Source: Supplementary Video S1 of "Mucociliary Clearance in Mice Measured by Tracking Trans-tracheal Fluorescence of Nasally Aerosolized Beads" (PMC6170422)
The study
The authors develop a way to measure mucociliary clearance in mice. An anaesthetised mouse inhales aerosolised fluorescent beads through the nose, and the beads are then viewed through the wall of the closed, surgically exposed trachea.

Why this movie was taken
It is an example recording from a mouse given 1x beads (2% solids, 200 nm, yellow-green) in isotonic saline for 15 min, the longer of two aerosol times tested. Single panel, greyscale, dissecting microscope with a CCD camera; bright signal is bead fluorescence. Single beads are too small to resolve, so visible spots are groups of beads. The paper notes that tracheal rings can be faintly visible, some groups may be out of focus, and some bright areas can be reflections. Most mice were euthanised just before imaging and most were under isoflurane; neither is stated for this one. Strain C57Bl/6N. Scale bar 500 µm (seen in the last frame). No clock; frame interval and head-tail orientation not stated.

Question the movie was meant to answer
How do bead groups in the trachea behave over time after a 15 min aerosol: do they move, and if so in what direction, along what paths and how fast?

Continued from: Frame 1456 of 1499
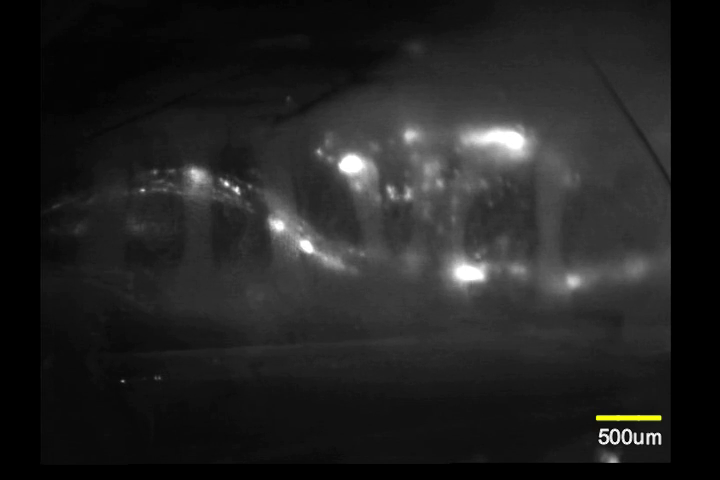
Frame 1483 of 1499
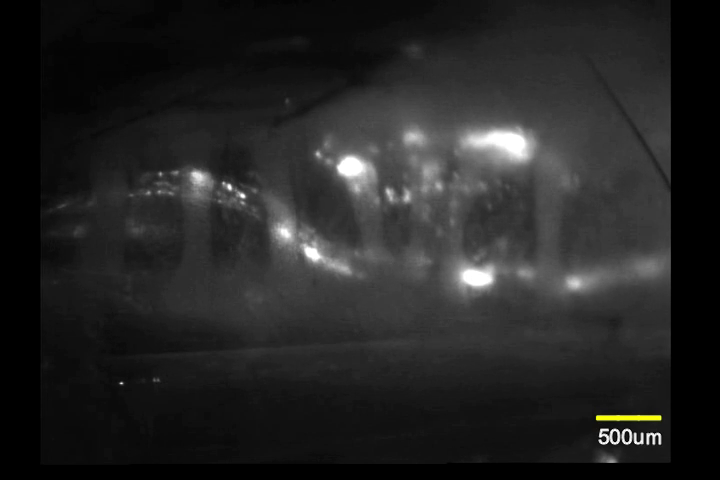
Cilia are probably still moving mucus along the whole route, with local speeds much as before. The whole trachea shifts slightly, mostly sideways, carrying even the anchored lower group about 20 µm, so I subtract that here. Over 0.9 s of near real-time playback, the two strand clumps on the oblique stretch make roughly 4.5-5.5 mm/min, and the incoming group beyond the bend about 4.5. The large clump behind the strand still creeps, at about 1.5.

The exception is the head: its brightest point barely leaves the edge of a pale band, while signal between it and the departing lobe strengthens. A real stall is possible, but more probably the wall reveals successive material as it emerges, so this is not a reliable speed. The strand's diffuse front nearly keeps pace with the clumps, so the bunching I suggested has not gone further.

Beside the route, the upper group's front edges forward only about 20 µm and its rear less than 10, too little over so short a time to say whether any of it is held.

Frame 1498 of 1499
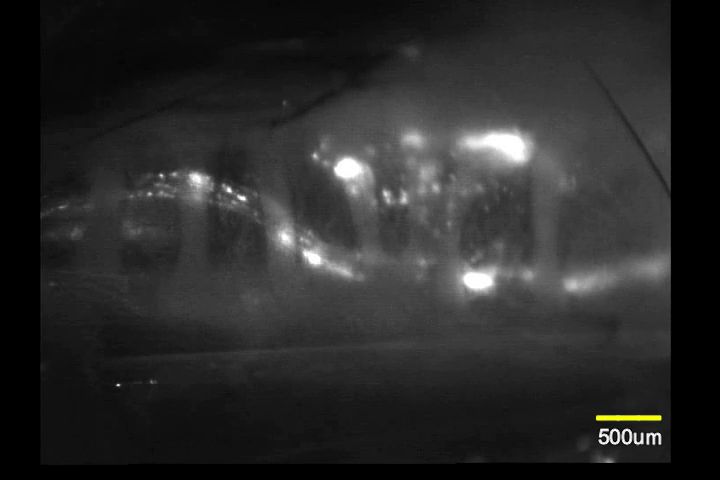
The airway lining is still clearing beads along its winding route as the recording ends. The trachea itself shifts a further 25 µm or so, now mainly against the direction of travel, taking the anchored lower group and paired specks with it, so this is tissue movement rather than reversed transport. Relative to that tissue, the strand's two clumps descend the oblique stretch at about 4-5 mm/min over 0.5 s of near real-time playback, the incoming group makes about 4, and the large clump behind still creeps at 1-2. Over so short a time these speeds are rough.

The head's brightest point nearly follows the shifting band edge, while signal beyond it stays elongated. That favours my suggestion that the wall reveals successive parts of a passing strand over a real stall; its dimming adds nothing, because the whole field flickers in brightness here.

The upper group's front gains about 10 µm. Lasting contrasts between neighbouring lanes, and a shared, bending path, make ciliary transport with local mucus adhesion the best explanation, though neither drainage nor the headward direction was tested.

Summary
The airway lining appears to work as a ciliated conveyor: beating cilia probably move mucus or surface liquid, and the beads trace that movement. Times assume near real-time playback, about 50 s in all, as the early label (2:40-3:30 min) implies; two companion recordings fit their labels at the same 30 or so frames per second.

From the start, clumps travelled one way along a curving route: into an oblique stretch, round a bend, along a row and around an exit bend. By about 8 s the leader neared the exit, and later clumps followed it while fresh streaks kept arriving. Speed depended on place: about 2-3.5 mm/min approaching the oblique stretch, 4-5 down it, about 2.5 just past the bend, then 4-6 along the row.

Beside the route, the lower group stayed fixed. The upper group was only partly anchored: over the whole movie its front advanced about 1.3 mm (1.6 mm/min). By about 15 s its rear had been left behind as a separate spot, which crept under 0.1 mm in the first 25 s, let go at about 26 s, and then followed at about 1.6 mm/min. Near the end the trachea itself shifted slightly.

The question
Largely answered for this recording. Bead groups do move, continuously and in one direction along the tracheal axis. They follow a shared, winding route, mostly at 2-6 mm/min, with a slower lane at about 1.6 mm/min and fixed groups alongside. Frames 1 and 244 show the common direction, unequal advance and the fixed lower group; frames 730, 1168 and 1498 show successive clumps on the same path and the slow upper lane. Frames 1456-1498 show tissue shift, which must be subtracted.

The speeds depend on assumed playback timing, and pale bands distort clump outlines. The field also brightens by about 40% at 24-26 s, so brightness does not measure bead number. Headward direction is probable but not shown, and drainage was not tested. One recording cannot show what is typical, but another study of the mouse tracheal wall found headward rafts on non-linear paths at different rates, averaging 3.3 mm/min, beside adherent beads (PMC8959816).

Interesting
1. *A slow zone at the bend.* Three large clumps moved at about 2.3-2.8 mm/min over the same quarter-millimetre or so just past it, then at about 4 beyond, while a faint cluster overtook one. Local cilia may be sparse or misaligned, or large clumps may meet more mucus drag. Fairly sure of the slowing, which remains when each clump is timed past fixed points; unsure of the cause. Test: map bead speed, then image ciliary density, orientation and beating at the same site.

2. *Neighbouring lanes that differ sharply, and a late release.* Fixed, slow and fast groups lie within about a millimetre, and one spot went from nearly still to moving while beads beside it stayed put. This could reflect patchy ciliation or tethered mucus; some fixed spots could be reflections or sit outside the lumen. Fairly sure of the contrast and of the release. Test: tilt the trachea to check drainage, stop the cilia, or loosen mucus with a reducing agent; then stain for cilia and mucins.

3. *Clumps that stretch and split.* The upper group divided, and the gap between the strand's two clumps grew from about 200 to 245 µm downslope, suggesting deformable mucus under uneven pull. Only tentative for the strand, because the wall scatters light. Test: label mucins alongside beads in an opened trachea.

